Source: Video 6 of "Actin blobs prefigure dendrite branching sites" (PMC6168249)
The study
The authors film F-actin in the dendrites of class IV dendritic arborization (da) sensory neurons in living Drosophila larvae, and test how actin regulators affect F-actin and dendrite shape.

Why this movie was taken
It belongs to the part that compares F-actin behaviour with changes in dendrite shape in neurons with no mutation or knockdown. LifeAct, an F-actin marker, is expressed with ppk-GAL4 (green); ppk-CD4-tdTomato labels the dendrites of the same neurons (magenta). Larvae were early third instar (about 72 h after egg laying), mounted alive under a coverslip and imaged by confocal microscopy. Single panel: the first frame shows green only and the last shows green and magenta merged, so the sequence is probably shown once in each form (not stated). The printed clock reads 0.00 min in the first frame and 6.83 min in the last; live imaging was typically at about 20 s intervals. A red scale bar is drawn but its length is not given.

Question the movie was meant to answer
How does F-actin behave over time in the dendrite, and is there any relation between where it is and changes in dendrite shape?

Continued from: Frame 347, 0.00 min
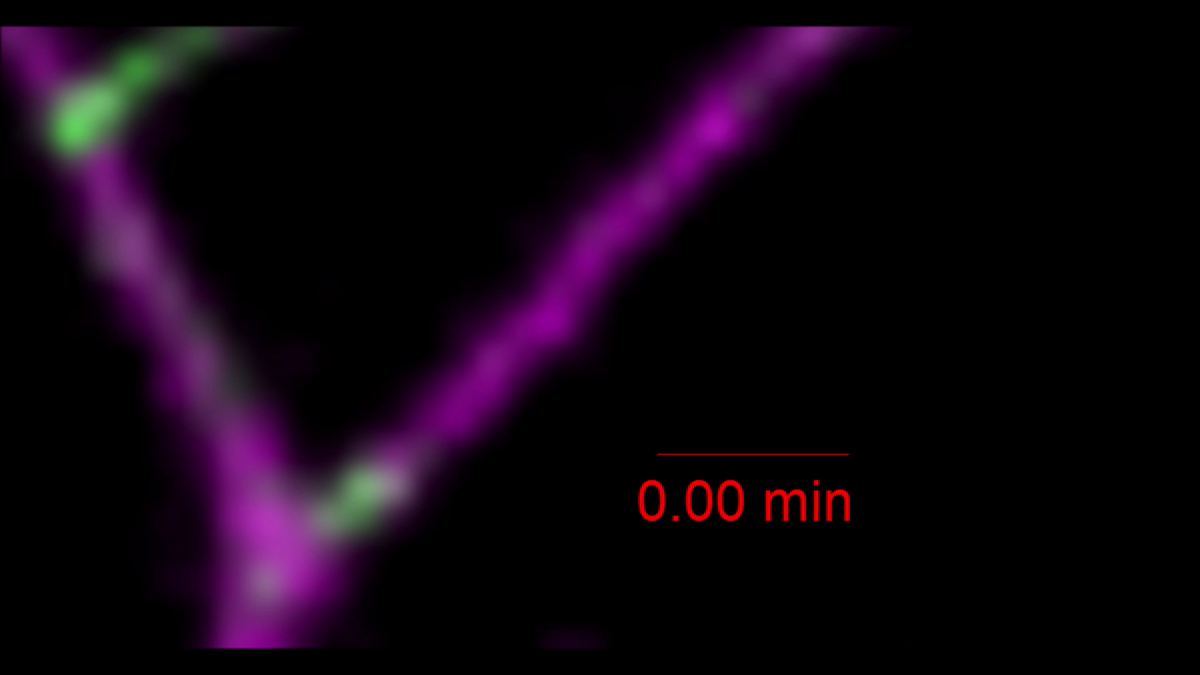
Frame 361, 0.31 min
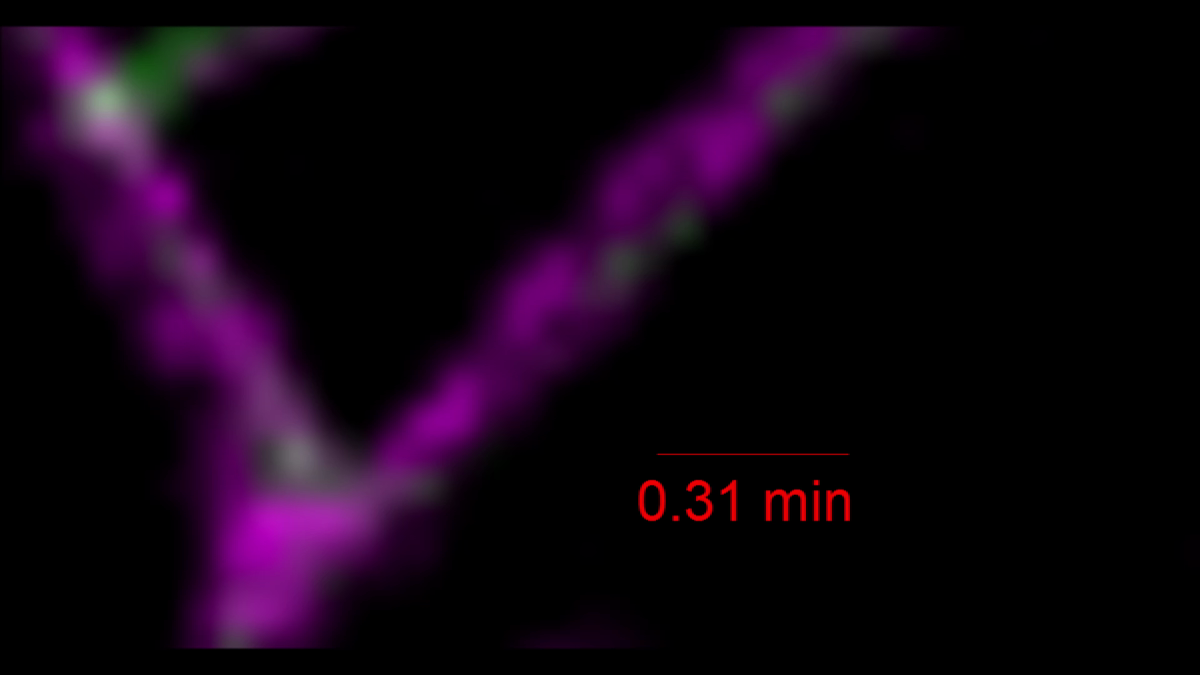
The thinner branch loses its basal F-actin patch while its membrane stays in place, so a stretch of dendrite can lose dense F-actin within 19 s without the branch retracting. CD4-tdTomato runs right through the stretch just beyond, where LifeAct is nearly absent, so focus loss alone cannot explain that gap; the dendrite there is locally poor in F-actin. Severing and disassembly could have cleared the patch, or it could have shifted across the fork, since the shaft's base gained a small focus in the same step. The earlier spur lies against the membrane of the branch's base, supporting a remnant of F-actin rather than a protrusion.

The shaft and thinner branch look broader and lumpy, but both widen along their length, and much of the shaft seems doubled, with weak lobes on its outer side. Larval movement during acquisition is more likely than swelling. It could also explain why the foci hug one edge of the thinner branch.

At the other junction F-actin again overlaps clear membrane. No membrane twig is evident where the later process arises.

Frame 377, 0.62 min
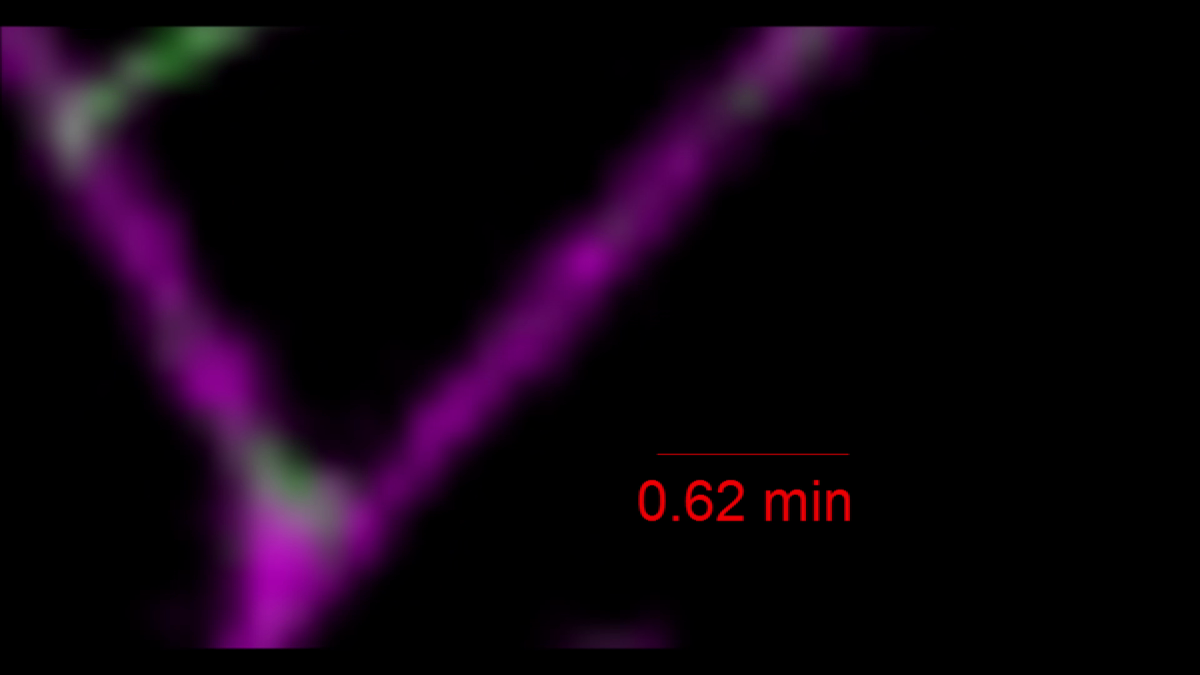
F-actin is gathering along the upper edge of the fork, beginning the build-up described at 1.24 min. The small focus at the shaft's base has spread into a band reaching across to the start of the thinner branch, while CD4-tdTomato stays strongest just below it, in the stem. The band is therefore not simply thicker dendrite holding more LifeAct; local nucleation or filament gathering is more likely, and the fork membrane has not clearly bulged.

The thinner branch keeps continuous membrane although its F-actin foci have largely faded, again showing filament loss without retraction. The shaft is now a single, narrower process, so its apparent doubling at 0.31 min was indeed most likely movement.

Just above the fork, the shaft's membrane forms a slight, LifeAct-poor shoulder facing the thinner branch. It could be a small swelling without dense actin, but one frame cannot exclude residual movement. At the other junction, F-actin runs into a side branch with little membrane signal; a shift between channels may contribute. No membrane twig has appeared.

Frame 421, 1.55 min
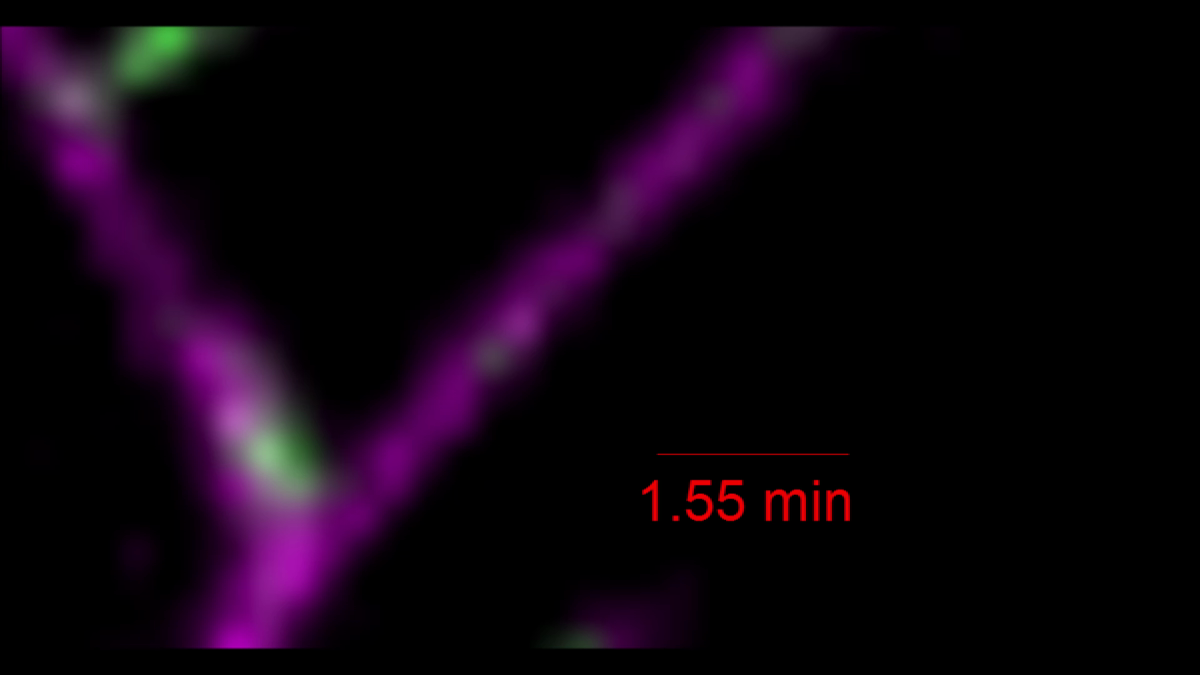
Membrane signal rises at the base of the shaft as F-actin concentrates there, though the dendrite has not clearly swollen. By 0.94 min F-actin had tightened into a cap over the stem, while membrane remained strongest beneath it. By 1.24 min the patch had become dense at the shaft's base, and CD4-tdTomato had risen there too, by roughly 30%. Bleed-through is unlikely to explain that rise, because strong F-actin in the side branch at the other junction brings little membrane signal. The membrane outline did not widen as this happened, so extra or folded membrane at the patch, or better local focus, is as likely as a true swelling.

Now F-actin extends up the shaft, densest on the side facing the thinner branch and partly beyond the membrane signal. The membrane outline is slightly fuller, but no more than it varies between other time points. Local polymerisation could be pushing membrane outward, but movement between channels could produce that offset, and blur could exaggerate the width.

At the other junction, F-actin shifted into the side branch, leaving the junction weaker. The thinner branch keeps continuous membrane with only faint F-actin foci. No membrane twig has appeared.

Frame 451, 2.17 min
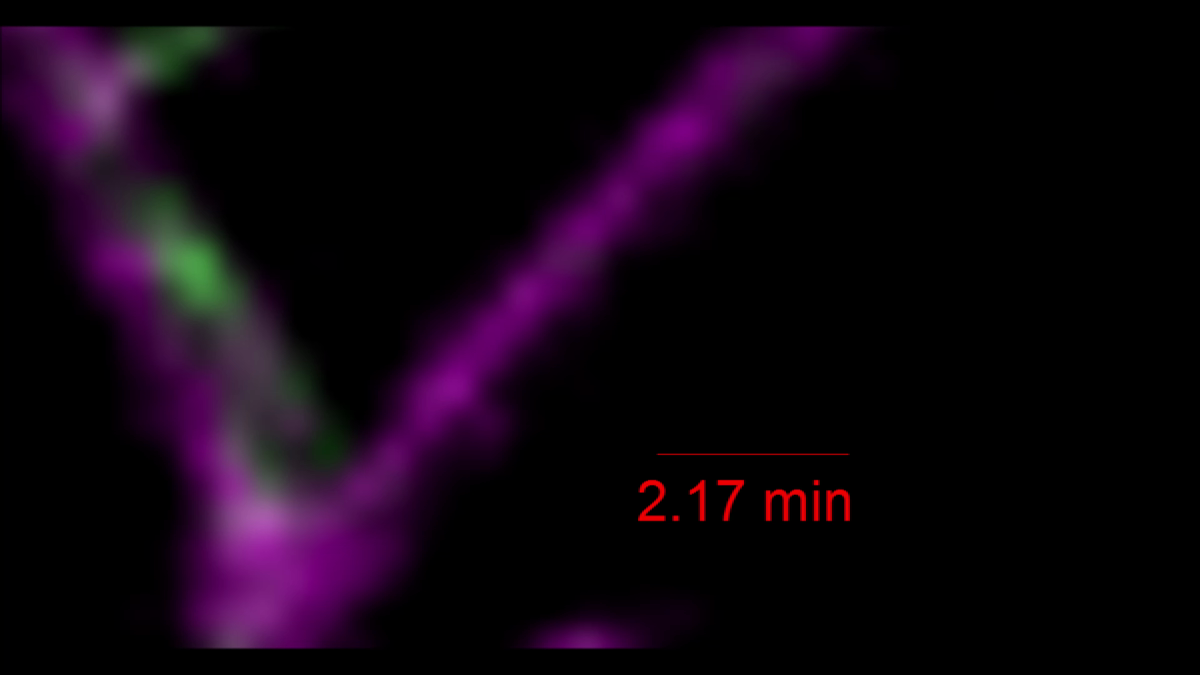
The fork's dense F-actin patch has dispersed to a modest focus and F-actin is now densest partway up the shaft, while membrane remains continuous at both sites. At 1.87 min the actin patch was compact and still at the fork, overlapping membrane. Within the next 19 s it dispersed. The new focus lies close to a membrane-rich thickening that was already present at 1.87 min with only weak F-actin alongside, so here the thickening may have preceded dense actin. Local assembly on that weak focus, with severing at the fork, explains this as well as transport does.

The stem, fork and shaft all look broad now, the shaft nearly doubled, with membrane along its outer side and F-actin along its inner side. Widening this general points to larval movement, including between channels, rather than swelling. The similar offset at 1.55 min is therefore weak evidence that actin was pushing membrane outward.

The thinner branch keeps its membrane with little F-actin. Its faint outer lobes are probably movement too; no membrane twig is established.

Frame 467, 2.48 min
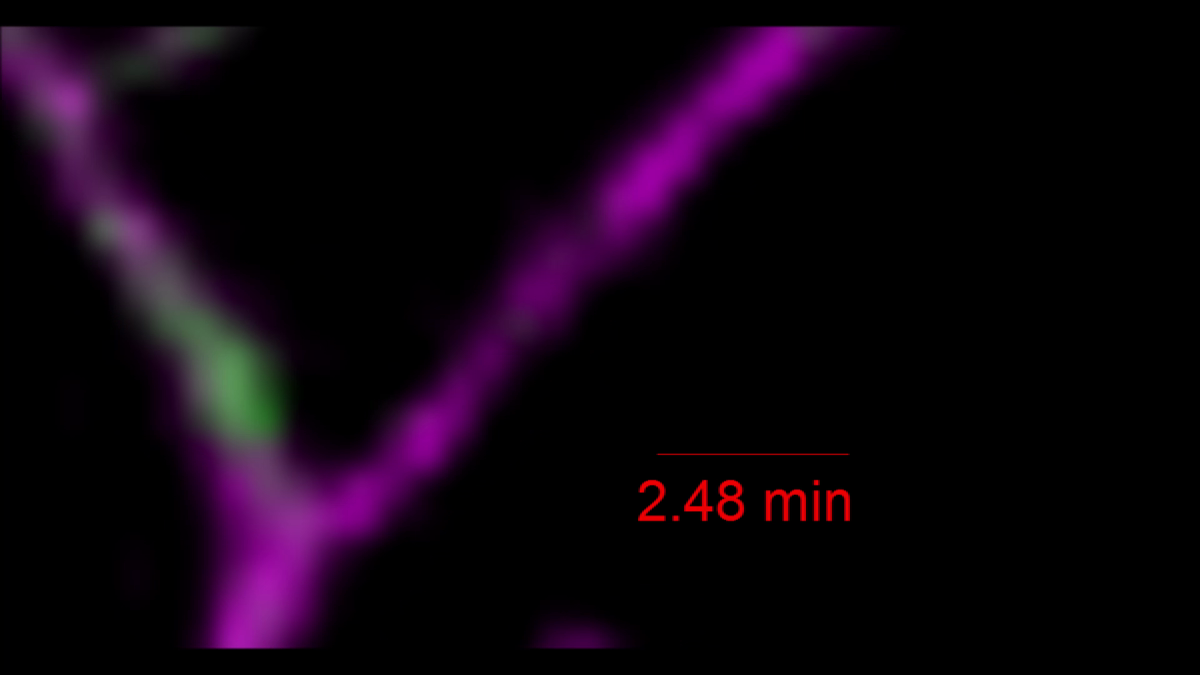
F-actin has reassembled in the lower shaft, between its previous focus and the fork, on a stretch where the membrane was already continuous. The new patch is long and densest on the side facing the thinner branch, with a weaker tail and a small separate focus toward the other junction. Local nucleation is plausible, but because the branches shifted, a slide back along the shaft remains possible. The tail covers mid-shaft too, so that stretch also carries a good deal of F-actin.

The stem, fork and shaft are single, narrower processes again, so their breadth at 2.17 min was mostly movement rather than swelling.

The shaft does look fuller at the patch, but its membrane is no wider there than just below it toward the fork, CD4-tdTomato is only moderate, and the inner edge is mainly LifeAct. Nothing here shows that F-actin is pushing the membrane out; blur or a channel offset could produce that edge.

The thinner branch has clear, uneven membrane with almost no F-actin and has kept about the same width, so its calibre does not depend on dense actin over these minutes. No membrane twig has appeared.

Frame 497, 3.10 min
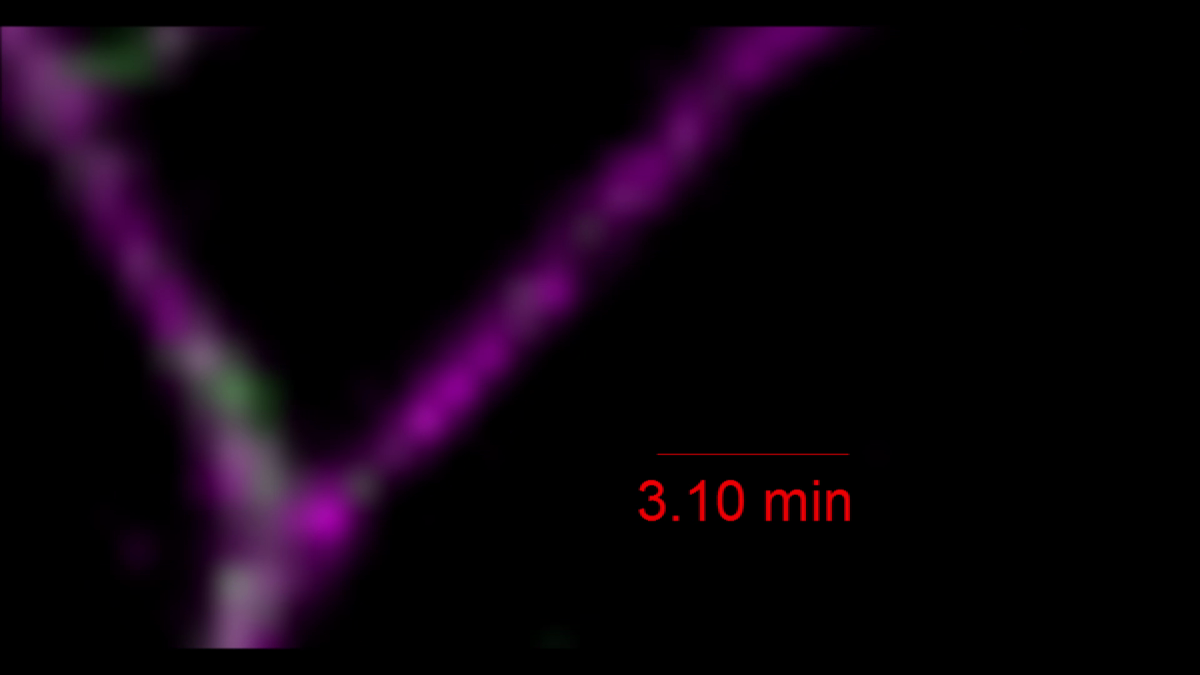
F-actin in the lower shaft first condenses, then begins to disperse, while a second accumulation forms in the stem. By 2.79 min the long patch had tightened into a compact, brighter focus, and LifeAct had risen in the membrane-rich stem. By 3.10 min the shaft focus is weaker, with a faint band reaching the fork, while the stem focus remains. The two foci coexisted, so the stem gain was probably separate local assembly rather than arrival of the whole shaft patch.

The shaft looked narrower when its focus was brightest, so blur from brightness alone does not explain the fuller outline at 2.48 min; condensation or movement could. Toward the other junction, the shaft lost F-actin but kept continuous membrane, while the side branch there regained F-actin.

The thinner branch's base dimmed at 2.79 min, which makes it look slender, but the width of its membrane hardly changed. It then regained a bright membrane spot beside a weakly LifeAct-positive neck. Focus or local membrane content probably changed there, rather than calibre. No membrane twig has appeared.

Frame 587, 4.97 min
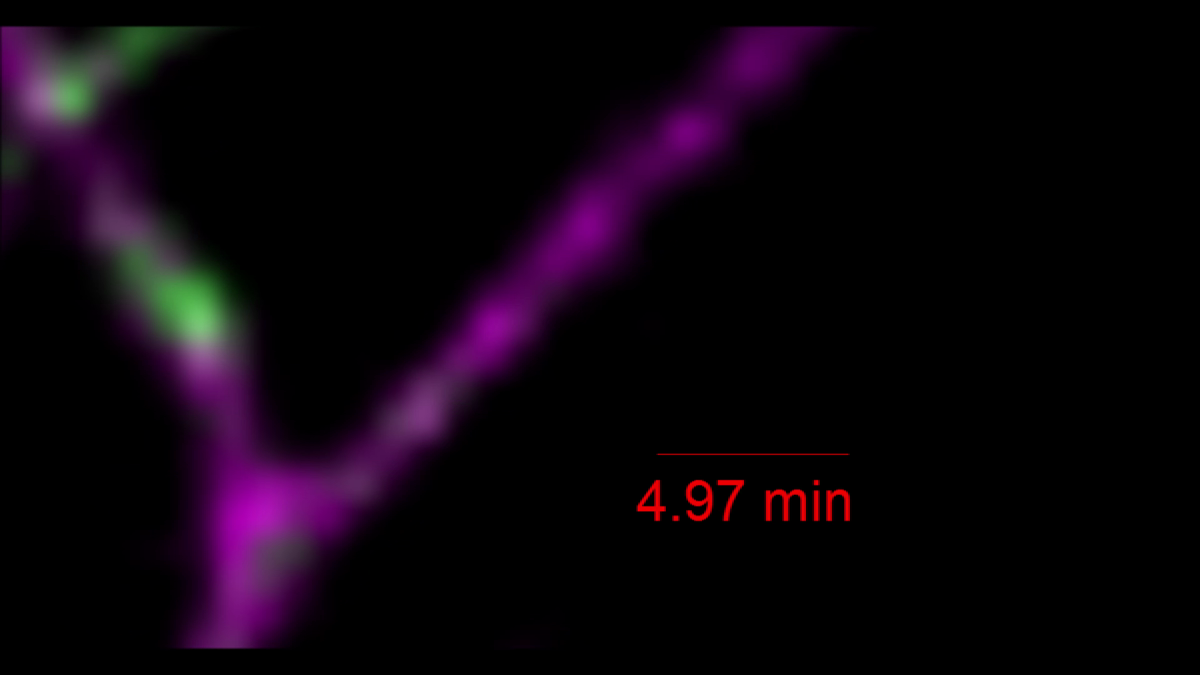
F-actin has assembled strongly in the middle of the shaft, on the stretch that later gives rise to the side process, and no membrane twig is visible there yet. The older lower-shaft focus faded over about a minute, apart from a brief partial recovery at 4.04 min. At 4.66 min the shaft held only weak LifeAct along a continuous membrane, and within 19 s the dense patch appeared farther up. LifeAct rose about fivefold on this stretch while membrane signal rose only about a fifth, and neither the fork nor the thinner branch lost any. Better focus or a shift of visible F-actin therefore cannot explain it all, and rapid local nucleation is likely. The same stretch held about 60% as much LifeAct at 2.48 min, without forming a branch.

The shaft looks fuller at the patch: its membrane outline is about a quarter wider than 19 s earlier and wider than at any time in the preceding two minutes. This is the better case for a swelling with F-actin, but it is one frame and movement could contribute. The fork, by contrast, is broad and membrane-rich with little F-actin; its outline varied throughout.

In the thinner branch, weak F-actin foci came and went along persistent membrane.

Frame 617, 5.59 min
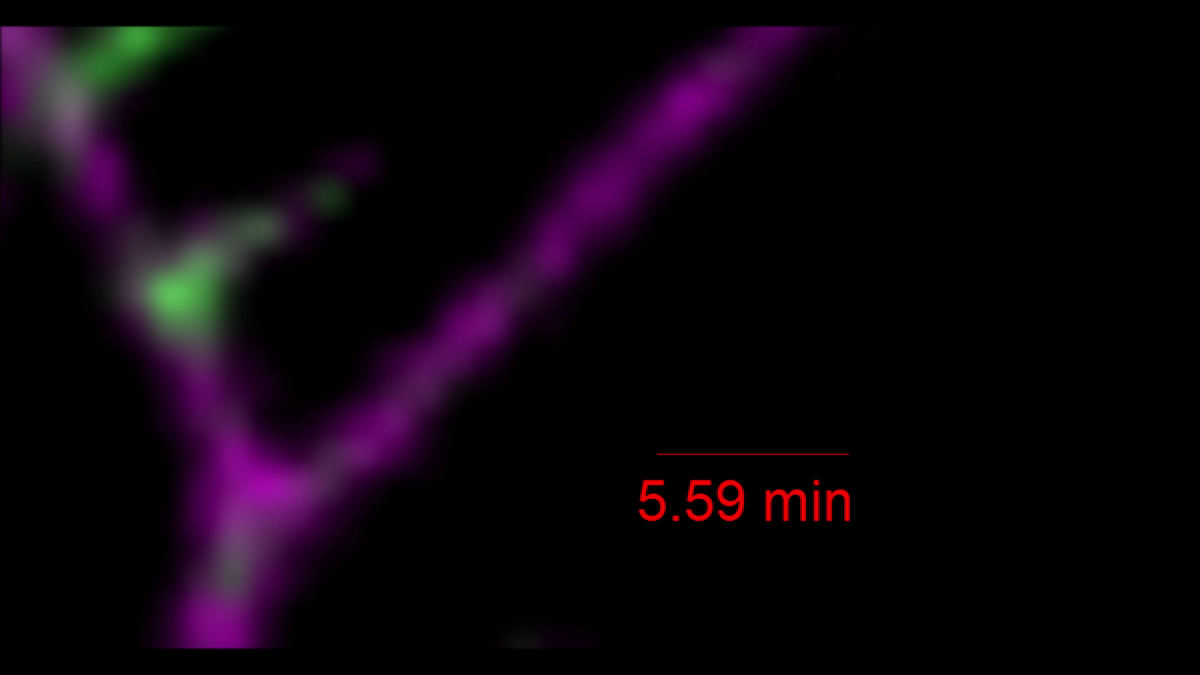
The shaft is sending out a new branch from the site where F-actin had just gathered, and its membrane is now visible. The dense patch at 4.97 min had no twig, and no membrane was detectable beside this stretch at any earlier time point. By 5.28 min the patch had become triangular, with a short F-actin-rich arm. Weak CD4-tdTomato already follows that arm to its end and curls just past it, so membrane and F-actin extended together once outgrowth began. By 5.59 min the membrane reaches about 1.8 times as far, with a small membrane spot beyond the last F-actin focus. The separate focus in my first-pass note therefore lies within one thin process.

Dense F-actin came before detectable membrane outgrowth by about one 19 s step, and it remains densest at the base. In other work on class IV neurons, LifeAct likewise intensifies at a site just before a filopodium leaves it, helped by the nucleator Spire (PMC12516318); Spire or Arp2/3 could act here, but neither is labelled. The membrane-only tip may hold too little F-actin to detect, or reflect movement between channels.

The earlier absence of a membrane twig strongly favours new growth, though refocusing of an extremely fine twig is not excluded. The fork, membrane-rich but F-actin-poor, formed no branch.

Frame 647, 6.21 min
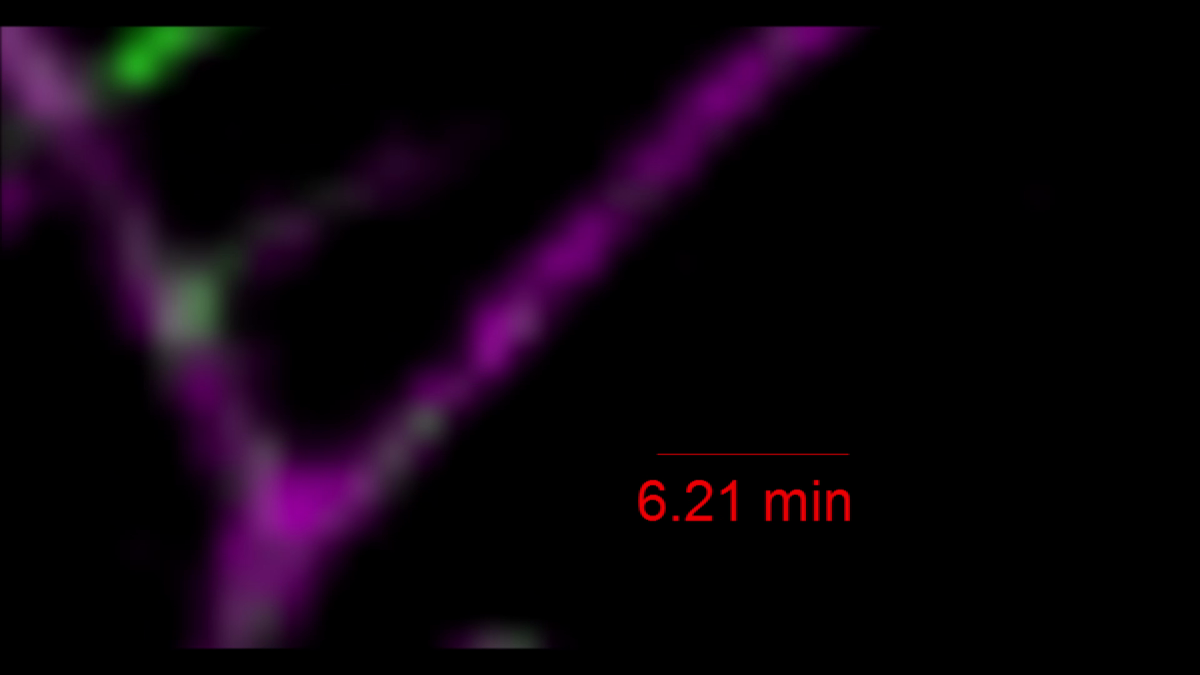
The new branch has lengthened further, and weak F-actin runs along most of it. At 5.90 min the basal patch had faded and LifeAct was nearly absent from the process, yet CD4-tdTomato still marked a faint, curved distal segment with a trace of membrane back to the shaft. By 6.21 min membrane clearly joins the process to the shaft and reaches about a third farther than its 5.59 min tip. LifeAct is continuous from the base through the middle and fades before the faint membrane tip; the outermost membrane may contain filaments too sparse to detect, or a channel offset could exaggerate the gap.

The 5.90 min dip was probably mostly an imaging effect. LifeAct fell in every segment at once and returned in every segment one step later, while along the shaft the two markers were displaced sideways from each other, as when the larva moved at 2.17 min. The shaft toward the other junction lost LifeAct but kept most of its membrane, so some disassembly is possible but cannot be separated from movement between channels.

F-actin is again dense at the base, though weaker than at 5.59 min. The fork remains membrane-rich and F-actin-poor, without a new branch.

